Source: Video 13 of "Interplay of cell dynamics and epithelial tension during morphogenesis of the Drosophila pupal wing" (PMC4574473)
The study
The authors film whole developing wings in living Drosophila pupae at cellular resolution, track the cells, perturb the tissue by laser or mutation, and compare the measured shape changes with a continuum mechanical model.

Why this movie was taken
It tests the model on a mechanically perturbed wing. The wing is wild type and expresses E-Cadherin:GFP (greyscale, outlines cells at their apical junctions). Before filming, a laser was used to ablate the extracellular matrix between the anterior wing margin and the surrounding cuticle, at about 22 h after puparium formation. Single panel; distal is right and anterior should be up, by the paper's convention. Magenta shading marks the hinge and green shading the blade. The purple and green rectangles are not image data: they are the model's simplified hinge and blade, and the hinge length includes a correction term. The study's wings were generally imaged every 5 min at 25°C; no clock or scale bar is visible in the frames seen.

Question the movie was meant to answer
How do the shapes of hinge and blade change over time after this cut, and how well or poorly do the model rectangles follow them?

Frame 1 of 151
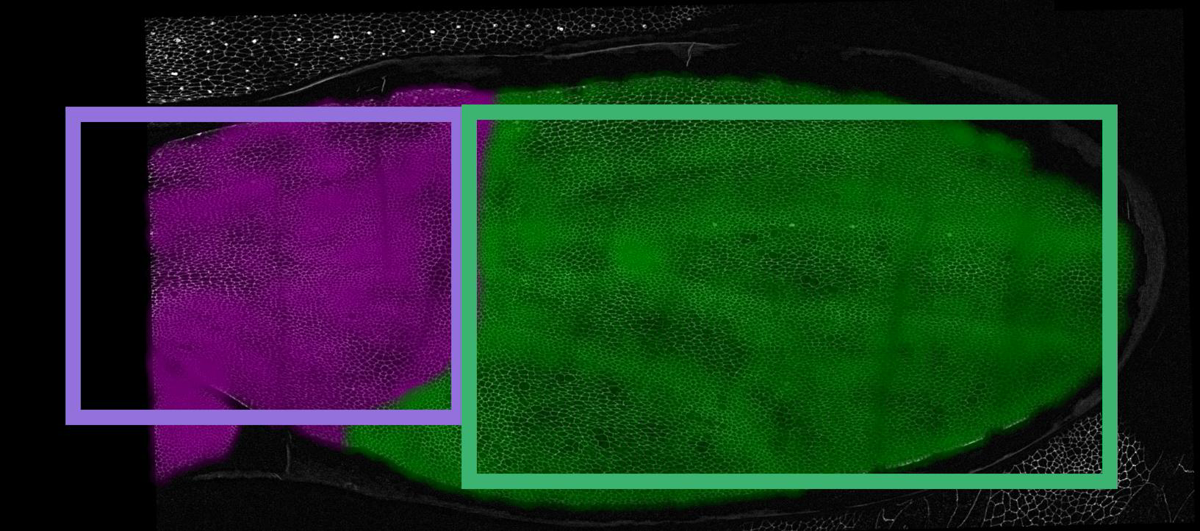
The pupal wing is a flat epithelial sac, and E-Cadherin:GFP outlines its cells at their adherens junctions. It has two mechanically coupled parts: a proximal hinge and a distal blade. In unperturbed wings the hinge starts contracting at about 16 h after puparium formation (PMC7617321) and pulls on the blade, whose margin is tethered to the cuticle by apical extracellular matrix containing Dumpy. Held against that pull, the blade lengthens proximodistally and narrows anteroposteriorly as its cells elongate, divide and exchange neighbours. Here the anterior tethers were ablated, so the movie asks how the wing reshapes when its anterior edge can retract more freely, and whether a model of two coupled rectangles captures this.

The study's clocked film of this same wing places this frame at 21.5 h, so hinge contraction is joined midway, and the blade already shows the strain: its cells are on average about one and a half times longer than wide, along the proximodistal axis. A few percent are enlarged and rounded, probably dividing. The hinge is still broad and the blade a wide leaf. Dark space separates the margin from the cuticle, but this frame alone cannot show the cut or any recoil. The rectangles stand for overall dimensions, so the curved blade overflows their sides and leaves the distal corners empty. The hinge rectangle extends proximally beyond the imaged tissue, probably because its length includes the correction for hinge outside the view.

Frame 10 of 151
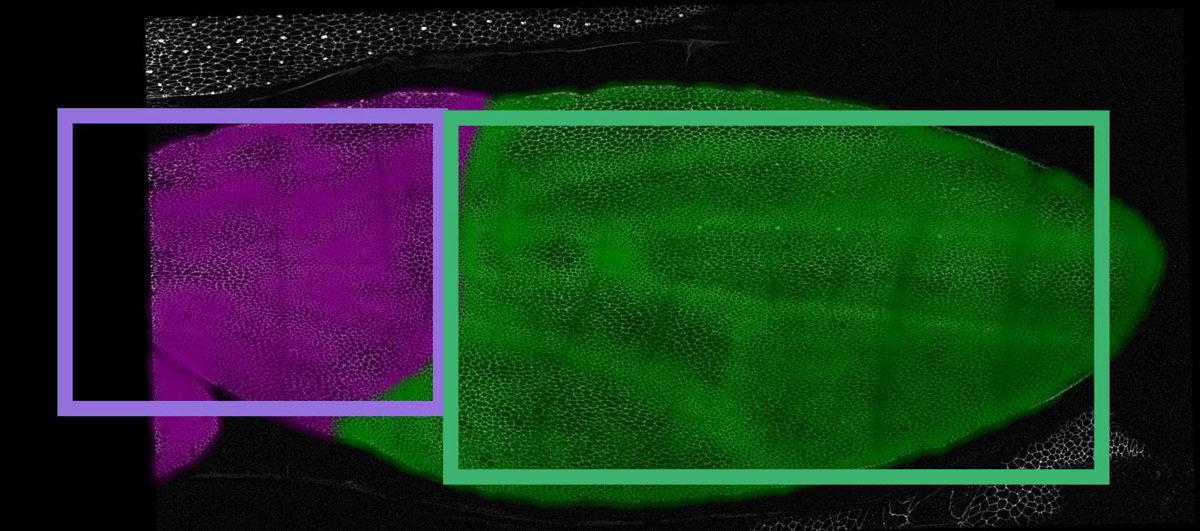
The hinge is contracting and pulling on the blade. Over about 55 min by the clock on the study's other film of this wing, the hinge–blade junction creeps steadily proximally and the hinge becomes about 3% shorter and narrower. Blade cells are drawn after it: tissue near the hinge moves about five times farther proximally than tissue near the tip. That gradient means the blade is being stretched along its proximodistal axis, as expected if the distal margin is still tethered. Blade cells remain clearly elongated along the same axis, slightly more so in some regions, and a few are still rounded and enlarged, probably dividing. The anterior blade margin also shifts slightly inward while the posterior margin barely moves, consistent with weaker anterior anchorage.

The model's blade rectangle likewise becomes slightly longer and narrower, and its hinge slightly shorter, so the early trends agree.

The tip's apparent distal gain is probably not growth: it appears by frame 3, then stops, as the nearby cuticle disappears from view, suggesting altered focus or projection. The rounded tip noted at frame 1 was therefore probably incompletely captured.

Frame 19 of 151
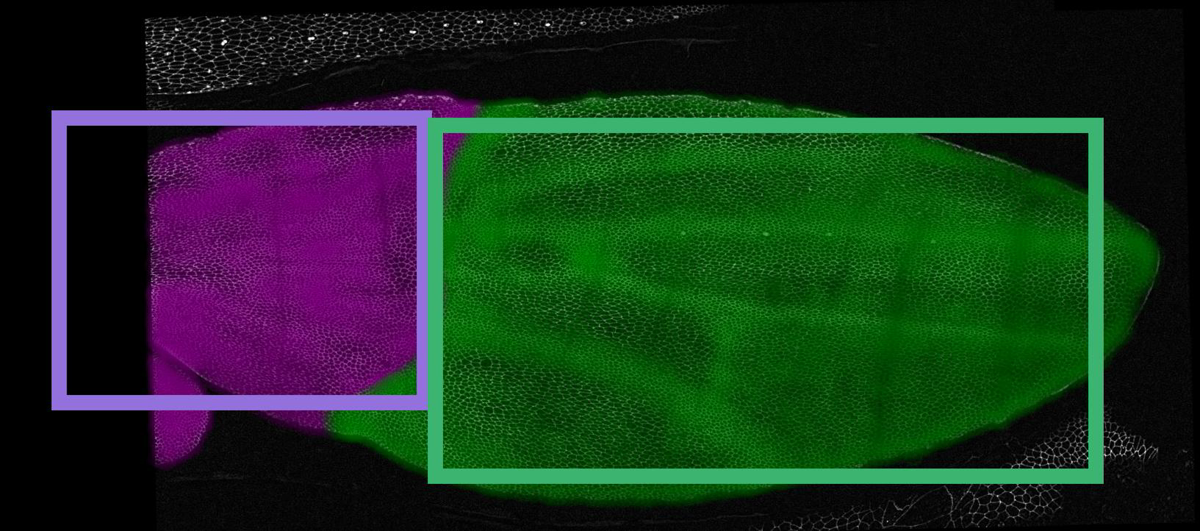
The hinge's pull continues at a fairly steady pace, and the blade responds by stretching rather than simply sliding proximally. Over about another 55 min, the hinge–blade junction moves further proximally. The bright dots along a longitudinal vein, probably developing sensilla, follow it in a gradient: proximal ones travel most, and the row lengthens by about 4%. The tip retreats only slightly, so distal tethers probably still hold most of the load. Blade cells keep their proximodistal elongation almost unchanged through the proximal and middle blade, while distal cells begin to lose some of it. Further cell elongation therefore does not explain most of the stretch; neighbour exchange probably contributes, though no exchanges were followed here. Enlarged rounded cells are becoming rarer, so divisions are probably tailing off.

Narrowing is now clearly asymmetric. The anterior blade margin moves inward and becomes slightly scalloped near the hinge, while the posterior margin stays almost in place. That strengthens the case for lost anterior anchorage.

The model's blade rectangle again lengthens and narrows by about 1–2%, while its hinge shortens and narrows. It tracks these overall trends, but cannot represent the scalloping or the local strain gradient.

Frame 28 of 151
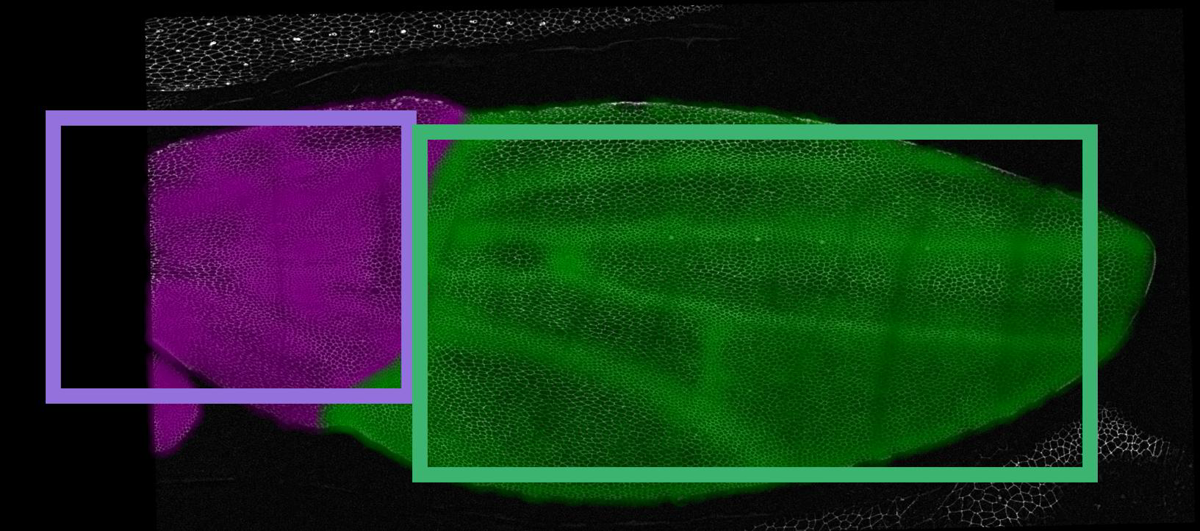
The hinge keeps contracting and the blade keeps yielding in convergent extension. Over about an hour, tissue beside the hinge moves proximally several times farther than the tip, and the distal anchorage therefore still appears to hold. The presumed sensilla spread apart by only 1–2%, so most of the new stretch now lies between them and the hinge.

The cells are changing too. Enlarged rounded cells have almost gone, so division has probably ceased in much of the blade. Blade cells in several regions have become slightly less elongated although the tissue keeps lengthening, which points to neighbour exchange beginning to carry the shape change. Other work on uncut wings describes cell elongation peaking near this stage and then relaxing (PMC10843330).

The anterior blade margin has again moved inward, while the posterior margin stays nearly fixed. The sensilla also shift posteriorly, so the displacement reaches into the blade rather than staying at the released edge. The hinge does the reverse, with its posterior edge drawing inward more than its anterior one. The lost anterior anchorage probably explains the blade's asymmetry, but the hinge's narrowing more likely reflects its own contraction.

The model's hinge loses about 2–3% in both length and width, and its blade gains just under 2% in length and loses slightly more in width. This matches the overall trends, but not the one-sided margin movement or the stretch gradient.

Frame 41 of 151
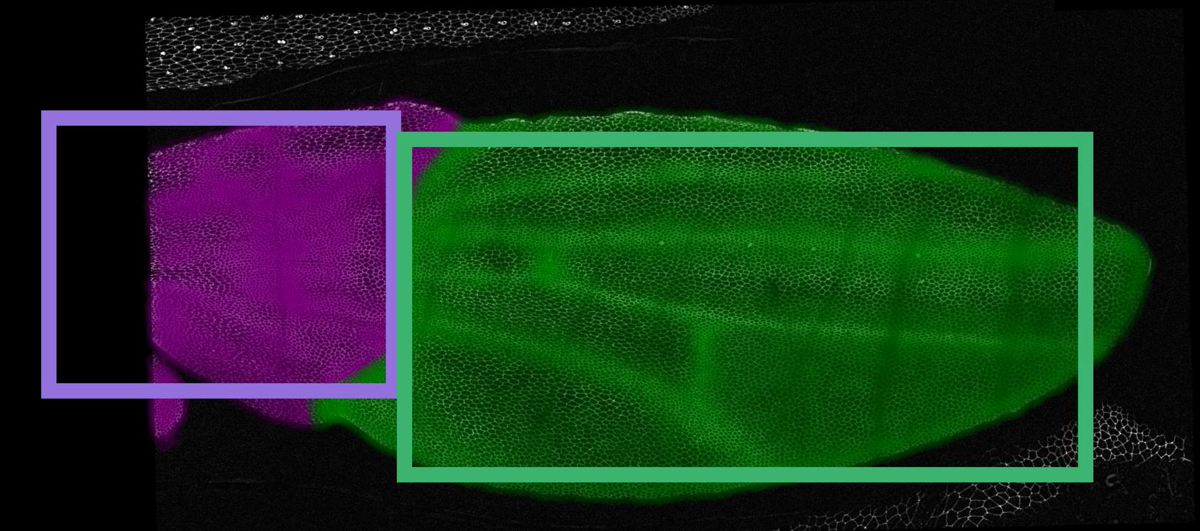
Blade cells are now rounding up while the tissue keeps stretching: over about 77 min they lose roughly a fifth to a third of their proximodistal elongation across the middle and posterior blade. With the tissue lengthening and few cells dividing, neighbour exchange is probably carrying the change, although individual exchanges were not followed.

The hinge keeps shortening at about the same rate as before, but the blade as a whole now lengthens about 40% more slowly. Deformation is concentrated in the proximal blade. The anterior crossvein moves proximally about twice as far as the presumed sensilla, so the tissue between them lengthens by roughly a tenth. The sensilla themselves now travel almost together. The tip yields only slightly, so the distal matrix probably still resists. The proximal tissue may be yielding most because it feels the pull most directly or because it flows more easily.

The anterior blade margin again moves inward, carrying the sensilla and tip slightly posteriorly, while the posterior margin stays nearly fixed. This fits lost anterior tethering.

The model's hinge shrinks by about 3% in length and 2% in width. Its blade lengthens by just over 1% and narrows by about 2%. It matches the overall shear but averages away the proximal concentration and the one-sided retraction.

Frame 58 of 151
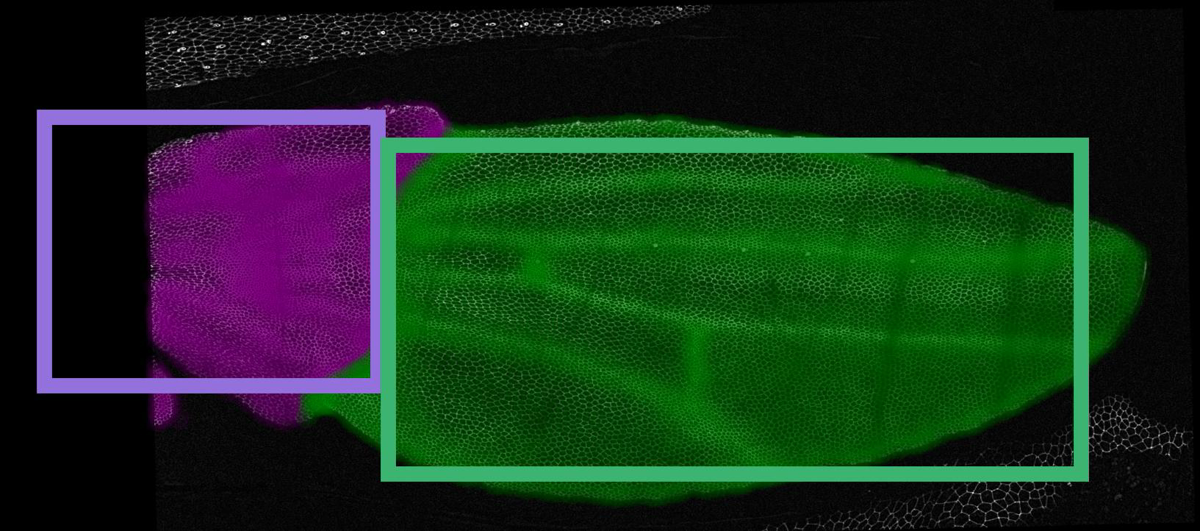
The hinge keeps contracting over roughly 100 min, a little more slowly than before, but the distal blade now mostly slides with it instead of stretching. The hinge–blade junction and anterior crossvein still move proximally farther than the sensilla, so the proximal blade lengthens, though more slowly. The sensilla, however, keep their spacing and retreat about as far as the tip. The distal anchorage is therefore probably creeping or being reeled in, which qualifies my earlier reading that it simply held.

Blade cells continue to round up and in the middle and distal blade now approach a regular hexagonal packing. Since the blade still lengthens while its cells shorten along the same axis, neighbour exchange probably carries the extension, relieving stored cell stretch.

The anterior margin and the sensilla again shift posteriorly while the posterior margin stays put. The anterior hinge lobe stands out beside the blade, but a similar lobe forms in the study's uncut wing, so the retraction can only have exaggerated it. Within the hinge, a central band is densely packed while cells near the blade are larger, a difference already visible at the start, suggesting patterned packing or contraction, although folding or depth could contribute.

The model hinge loases about 3% in length and 2% in width. Its blade gains under 2% in length and loses about 2% in width, averaging proximal stretch with distal sliding.

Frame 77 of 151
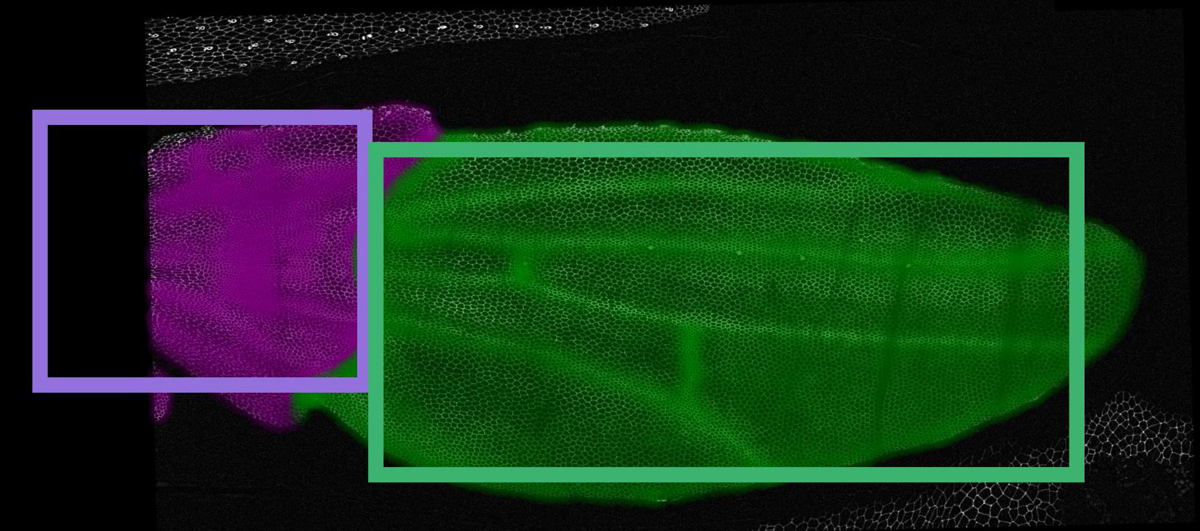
The hinge is still contracting and pulling on the blade, but more weakly. Over roughly 110 min the strain is smaller than in the previous interval. The hinge–blade junction and anterior crossvein move proximally almost together, two to three times as far as the sensilla, so stretch now falls mainly between crossvein and sensilla, which separate by about 6–7%. This refines my earlier picture: the tissue nearest the hinge is mostly carried along. The sensilla keep their spacing and the tip barely retreats, so the distal anchorage probably still bears load. Blade cells have nearly finished rounding up; only the proximal and posterior blade still lose noticeable elongation.

The anterior blade margin again retracts, becoming more scalloped, and the sensilla shift posteriorly while the posterior margin stays put. Lost anterior tethering still fits, although small spikes now project from the margin, so its bumps are partly developing sensory organs.

The model hinge loses about 2–3% in length but almost no width, and the blade lengthens and narrows by just over 1%, nearly preserving area. The actual junction bows proximally past the straight model boundary.

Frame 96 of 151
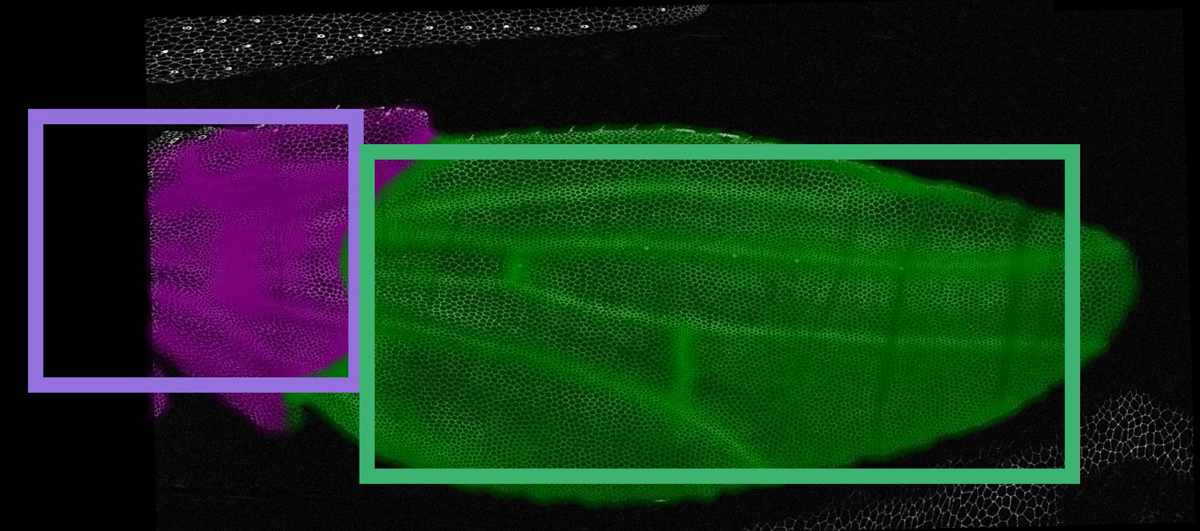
The hinge's pull has nearly run out: over nearly two hours it shortens by only 1–2%, and the blade is carried along more than it is stretched. The hinge–blade junction still creeps proximally, but the anterior crossvein, the sensilla and the tip all retreat by similar, small amounts, so the previous stretch between anterior crossvein and sensilla has almost stopped. Either hinge contraction is weakening, or the blade now resists deformation while its distal anchorage yields slightly; motion alone cannot separate these. Blade cells, too, have almost stopped changing shape and keep a nearly regular packing. Anterior margin retraction has also nearly ceased, so most of the release has probably played out.

Meanwhile the anterior margin is differentiating: its regularly spaced, slanted spikes lengthen, probably growing sensory bristles. This strengthens the view that some earlier scalloping came from sensory organs rather than lost tethering.

The model slows too: hinge width is almost unchanged, and the blade changes by under 1% in each dimension. Its distal edge retreats less than the real tip, though the difference is small.

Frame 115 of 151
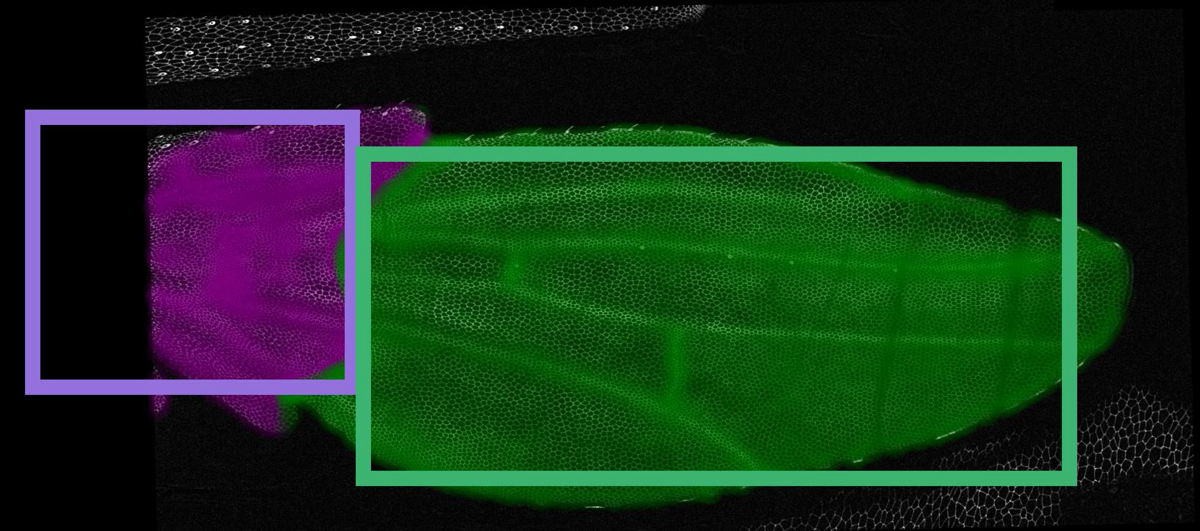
The wing has almost stopped changing shape. Over nearly two hours the hinge–blade junction and proximal blade shift proximally only slightly, while the tip and distal blade retreat two to three times as far. The blade's distal part therefore shortens by about 1% instead of stretching, as expected if the distal anchorage slips a little or the tip curls out of the imaged surface. The neighbouring body epidermis also moves, but it is a living tissue with its own movements and so is a poor reference for drift.

The hinge keeps its densely packed central band, but its cells show no clear further compaction. Hinge contraction and blade resistance have therefore probably come into near balance, at about 33 h after puparium formation if the clock of the companion film is extended; other work follows these flows to around 32 h (PMC10843330). Stillness does not mean zero tension, however: only another cut would show whether the blade is still under load.

The anterior margin keeps its presumed bristles and its retracted position, so the asymmetry left by the cut appears to persist.

The model plateaus as well, both rectangles holding length and width within about 1%, while the wing's curved, tapered form remains outside its reach.

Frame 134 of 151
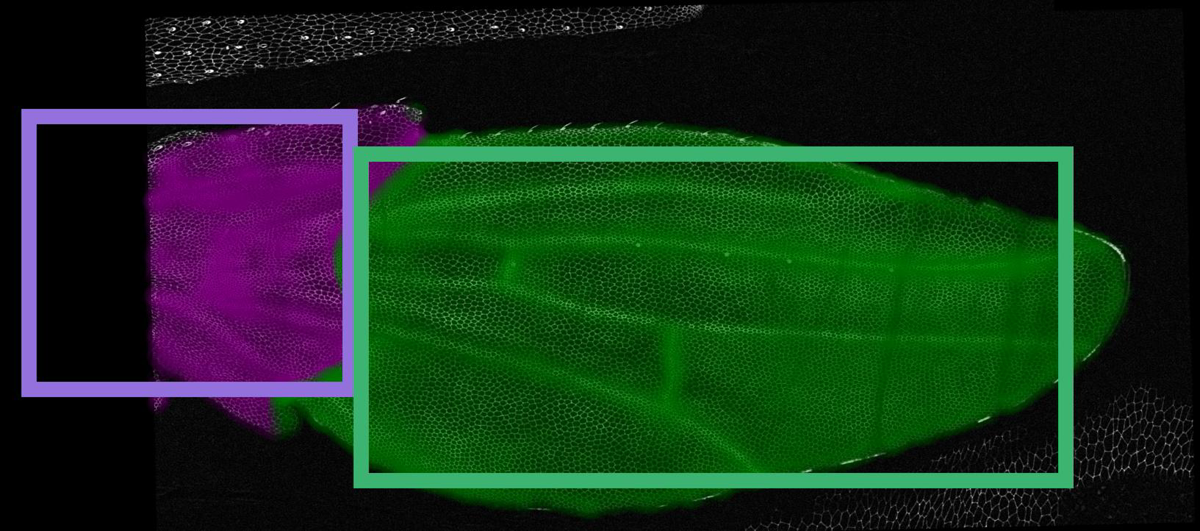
The wing stays near mechanical balance, and its long narrowing trend has stopped, perhaps reversing very slightly. Over nearly two hours, crossveins, sensilla and tip all shift proximally by small, similar amounts with nearly unchanged spacing, so the blade is being displaced as a unit rather than stretched, whether by residual hinge pull or drift.

The posterior blade margin now sits marginally farther outward, the anterior margin hardly at all, and the hinge is also a little wider. The small widening may mean that hinge contraction is relaxing or that cells are flattening as they differentiate, but a change in how the curved tissue is projected could look the same. The hinge keeps its densely packed central band, so relaxation, if real, has not undone its uneven contraction.

The model hinge widens by 1–2% and the blade by under 1% at almost constant lengths, so it follows even this faint reversal.

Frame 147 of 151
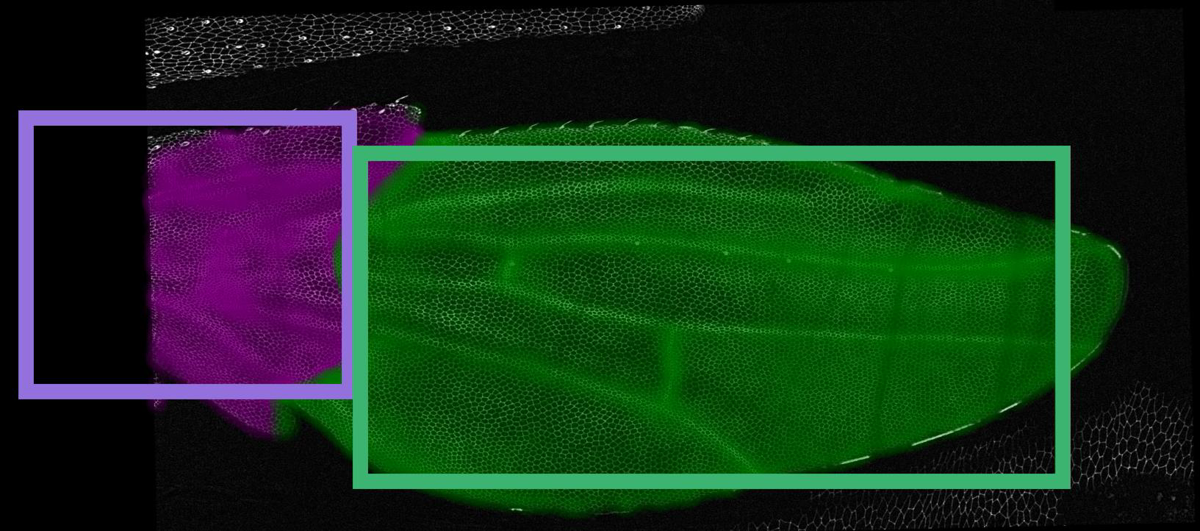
The wing is at rest as a shape. Only about the first 55 min of this interval is new: the picture is unchanged from frame 144 onward and repeats frame 143, so the final stillness of the movie says nothing about the wing. Up to that point the crossveins and presumed sensilla stay in place with their spacing unchanged, and the tip shifts barely, if at all. Hinge pull and the blade's resistance therefore probably remain balanced, though the tissue may still be under tension.

The slight widening at frame 134 continues only faintly, so it may be a slow relaxation or a projection effect. The hinge keeps its densely packed central band, and the anterior margin keeps its presumed bristles and retracted position.

The model's blade holds its dimensions within about half a percent. Its hinge lengthens by less than 1%, mainly at the proximal edge beyond the imaged tissue, so this cannot be read as visible hinge cells stretching. The rectangles have captured the slowing and the plateau, but not the asymmetric margin retraction or the local stretch gradients.

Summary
The hinge acts as the motor and the blade as the load. Hinge tissue contracts and draws the hinge–blade junction proximally, while remaining matrix tethers, probably strongest at the tip, resist. Blade tissue is therefore stretched proximodistally and narrows anteroposteriorly. The study's clocked film of this same wing starts at 21.5 h after puparium formation and shows that this movie skips about one time point in five, so each stored frame is about 6 min; times after about 32 h are extrapolated. Frames 144–151 repeat frame 143.

In the first 2¾ h (to frame 28), this convergent extension was fastest, blade cells were strongly elongated, and the rounded, probably dividing cells disappeared. The anterior margin moved inward while the posterior margin barely moved. By about 5¾ h (frame 58), roughly four-fifths of the length change was complete and stretch lay mainly in the proximal blade. Between frames 28 and 77 the cells rounded up although the blade kept lengthening, so neighbour exchange probably took over; uncut wings likewise relax cell elongation (PMC10843330). By about 9½ h (frame 96), strain had nearly stopped and anterior bristles were growing. From about 11½ h (frame 115), the blade held its shape apart from a slight late widening, suggesting near balance between hinge pull and blade resistance. Tension and individual neighbour exchanges were not measured here.

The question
Partly answered. Between frames 1 and 147, the model hinge shortens by about 16% and narrows by 9–10%. Its blade lengthens by about 10% and narrows by about 11%, its area falling by under 3%. Frames 1, 28 and 58 show most of this change; frames 115 and 147 show the plateau. Over a similar hinge shortening, the model blade of the study's uncut wing (Video 10) also lengthens by about 9% but narrows by only about 5%, and that of the distally cut wing (Video 12) lengthens by only 2–3%. The anterior cut therefore seems chiefly to permit extra narrowing, with one wing of each kind. The rectangles follow the overall timing, but miss the one-sided anterior retraction, bowed junction, tapered outline and local strain. The proximal hinge lies outside the view, so its length cannot be checked. If the rectangles were fitted to this wing, their agreement is not an independent prediction.

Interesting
1. The anterior crossvein and first presumed sensillum separate by roughly 60%, whereas the sensilla spread only about 9%, nearly all by frame 28. In an uncut wing (Video 5, 21–32 h) stretch is more even: about 30% from crossvein to first sensillum and 17% among sensilla. The cut may shift strain proximally, or proximal tissue may be softer or more stressed. I am confident of the difference, but not its cause, and the sensilla may not correspond one to one; cell tracking plus regional laser cuts would distinguish these.

2. A central hinge band is densely packed while hinge cells nearer the blade are larger, already at frame 1 and still at frame 143. Contractility may be patterned within the hinge, but folding is possible. Confidence is moderate; cell areas from depth-resolved stacks, with myosin imaging, would test it.

3. Longitudinal veins and the posterior crossvein, indistinct at frame 1, are clear by frame 28 and thinner later. Vein differentiation apparently proceeds during the flow despite the cut. Vein refinement could interact with tissue strain, though projection affects contrast. Confidence in the sharpening is moderate, and low for any mechanical link; vein reporters in cut and uncut wings would test it.

